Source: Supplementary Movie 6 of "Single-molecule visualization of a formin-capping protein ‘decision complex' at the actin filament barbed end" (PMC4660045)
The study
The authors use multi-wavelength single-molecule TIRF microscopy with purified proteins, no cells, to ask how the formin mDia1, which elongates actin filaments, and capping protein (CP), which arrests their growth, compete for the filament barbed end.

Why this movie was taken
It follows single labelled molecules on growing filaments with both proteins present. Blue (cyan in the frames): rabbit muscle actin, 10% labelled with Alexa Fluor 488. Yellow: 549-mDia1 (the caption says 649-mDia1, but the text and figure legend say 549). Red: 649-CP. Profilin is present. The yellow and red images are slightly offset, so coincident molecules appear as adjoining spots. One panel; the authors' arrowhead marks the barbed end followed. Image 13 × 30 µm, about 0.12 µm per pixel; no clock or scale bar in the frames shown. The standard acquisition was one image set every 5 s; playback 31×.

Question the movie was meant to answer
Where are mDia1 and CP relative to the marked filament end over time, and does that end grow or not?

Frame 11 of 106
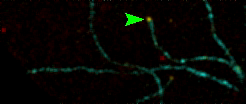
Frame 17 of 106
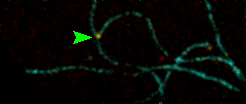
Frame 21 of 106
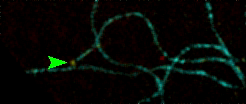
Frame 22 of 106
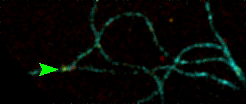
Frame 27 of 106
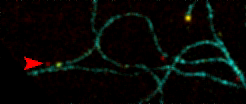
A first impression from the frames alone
MDia1 is moved back from the tip by CP, stays on the filament, then rejoins the capped tip. Seen: mDia1 is at the tip in frame 23. In frames 24-27 CP is at the tip and mDia1 lies about 1 µm behind it, slightly behind its own frame 23 position, so this is more than the tip outgrowing a parked formin. In frame 28 mDia1 is again beside CP and growth does not resume. Established: mDia1 can bind a CP-occupied end, and formin displaced by CP can diffuse along the filament (both cited in the notes). Inference: a displaced formin can remain on the filament and re-form the shared state from the side. That would be a second route into the complex, different from CP joining formin directly at the upper filament's end. A second formin landing as the first left is not excluded, and overlap with a neighbour hides part of the tip.

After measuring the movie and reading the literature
Displaced formin slides back to capped filament tip
In the one event shown, a growth-promoting protein pushed off the end of an actin filament by a blocking protein stays on the filament for about 20 seconds and then rejoins the blocked end, which is what the authors made this movie to show and plotted in their Figure 4.

Two things could not be tested: whether it is the same formin molecule throughout (one colour, images 5 s apart), and whether sliding is absent without CP (the no-CP movie was only glanced at).

The observation is real. It is one event on one filament. In the shared complex, the red and yellow spots have a fixed offset. After removing it, CP and mDia1 are 0.57, 0.90, 0.77 and 1.21 µm apart in frames 24-27 and 0.02 µm apart in frame 28. Across 74 later frames of the same complex the median distance is 0.03 µm. Two frames exceed 0.25 µm, and both are tracking errors caused by a neighbour's formin-tipped end growing past. Tip CP barely moves while mDia1 goes back, forward and back again, so a tip growing away from a parked formin is excluded. The reader's 'behind its frame 23 position' holds for three of four frames.

The reader left open that a second formin landed as the first left. One bright formin spot is present in all 14 frames from 20 to 33, and the movie can show two formins when there are two. Landings are rare. Some measurements lean the other way: the spot is about 25% brighter off the tip, the return step of 1.22 µm is about twice the expected diffusive step, and CP is not clearly visible in frame 23. None shows a gap or a second spot.

Of three other CP movies, Movie 5 shows a slide ending in loss, Movie 4 shows loss with no visible slide, and Movie 3 cannot be scored. None repeats the recapture.

The explanation is the authors' own. This movie's caption is mDia1 sliding and 'its recapture by the barbed end'; the abstract and Results say the same. Fig. 4a,b plots this filament, with times matching frames 23, 27, 28 and 102. Fig. 5b draws the sliding state. The paper counts sliding in 43% of 63 dissociations and 11 recaptures. A later EM paper cites the sliding and sees mDia1 around filament cores without CP. Both the reader's observation and interpretation are right, and nothing is left as new. Displacement by CP, molecular identity and diffusion as the route back are inferred here, not shown by this single event.

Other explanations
1) The first formin leaves and a second lands on the side. About 3%. For: other spots do land in the field; brightness rises about 25% at frame 24; the last step is large. Against: no empty or two-spot frame among 14, although two formins are resolvable. At most 17 new bright spots appear in 105 frames over the whole field, a count inflated by growing tips; inference: well below 1% per frame for the last 1.5 µm.
2) mDia1 is parked while the tip outgrows it. Below 1%. Tip CP stays at x 47.5-48.5 while mDia1 moves both ways.
3) mDia1 is on the neighbouring filament. About 1%. A neighbour's formin did mislead the tracker in frames 68-69, so this can happen, but in frame 24 the marked filament is clear of its neighbour and carries the spot.
4) Channel offset or filament waving. Below 1%. The offset is stable in 72 of 74 complex frames.

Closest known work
PMC4660045 (opened): same movie, same event, same interpretation, with statistics. Nothing is left as new.
PMC9816646 (opened, matching passages): EM of mDia1 FH2 around filament cores without CP; cites the source for CP-displaced mDia1 diffusing on filaments. The passages read show no recapture at a capped end.
PMC4660058 (opened by keyword only; no hits for slid/diffus/side of/rebind): companion paper; its abstract reports simultaneous CP and mDia1 at barbed ends.
PMC10326068 (abstract only): twinfilin, CP and formin at one end.
The source's ref. 31 for DAAM1 sliding was not opened.

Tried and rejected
Second formin spot or gap: none in 14 frames; the first version was contaminated by the arrowhead in frames 22-23 and was redone. Exchange by intensity: no loss or doubling, but a rise of about 25% in frames 24-27. Colour lag: excluded by simultaneous excitation. False separations: 2 of 74 complex frames, both a passing neighbour. A red spot about 1.15 µm behind the tip in frame 22 lasts one frame and is unexplained. Movie 2 as a negative control: too crowded and thinly sampled. Frame differences around the event show no repeated frame.

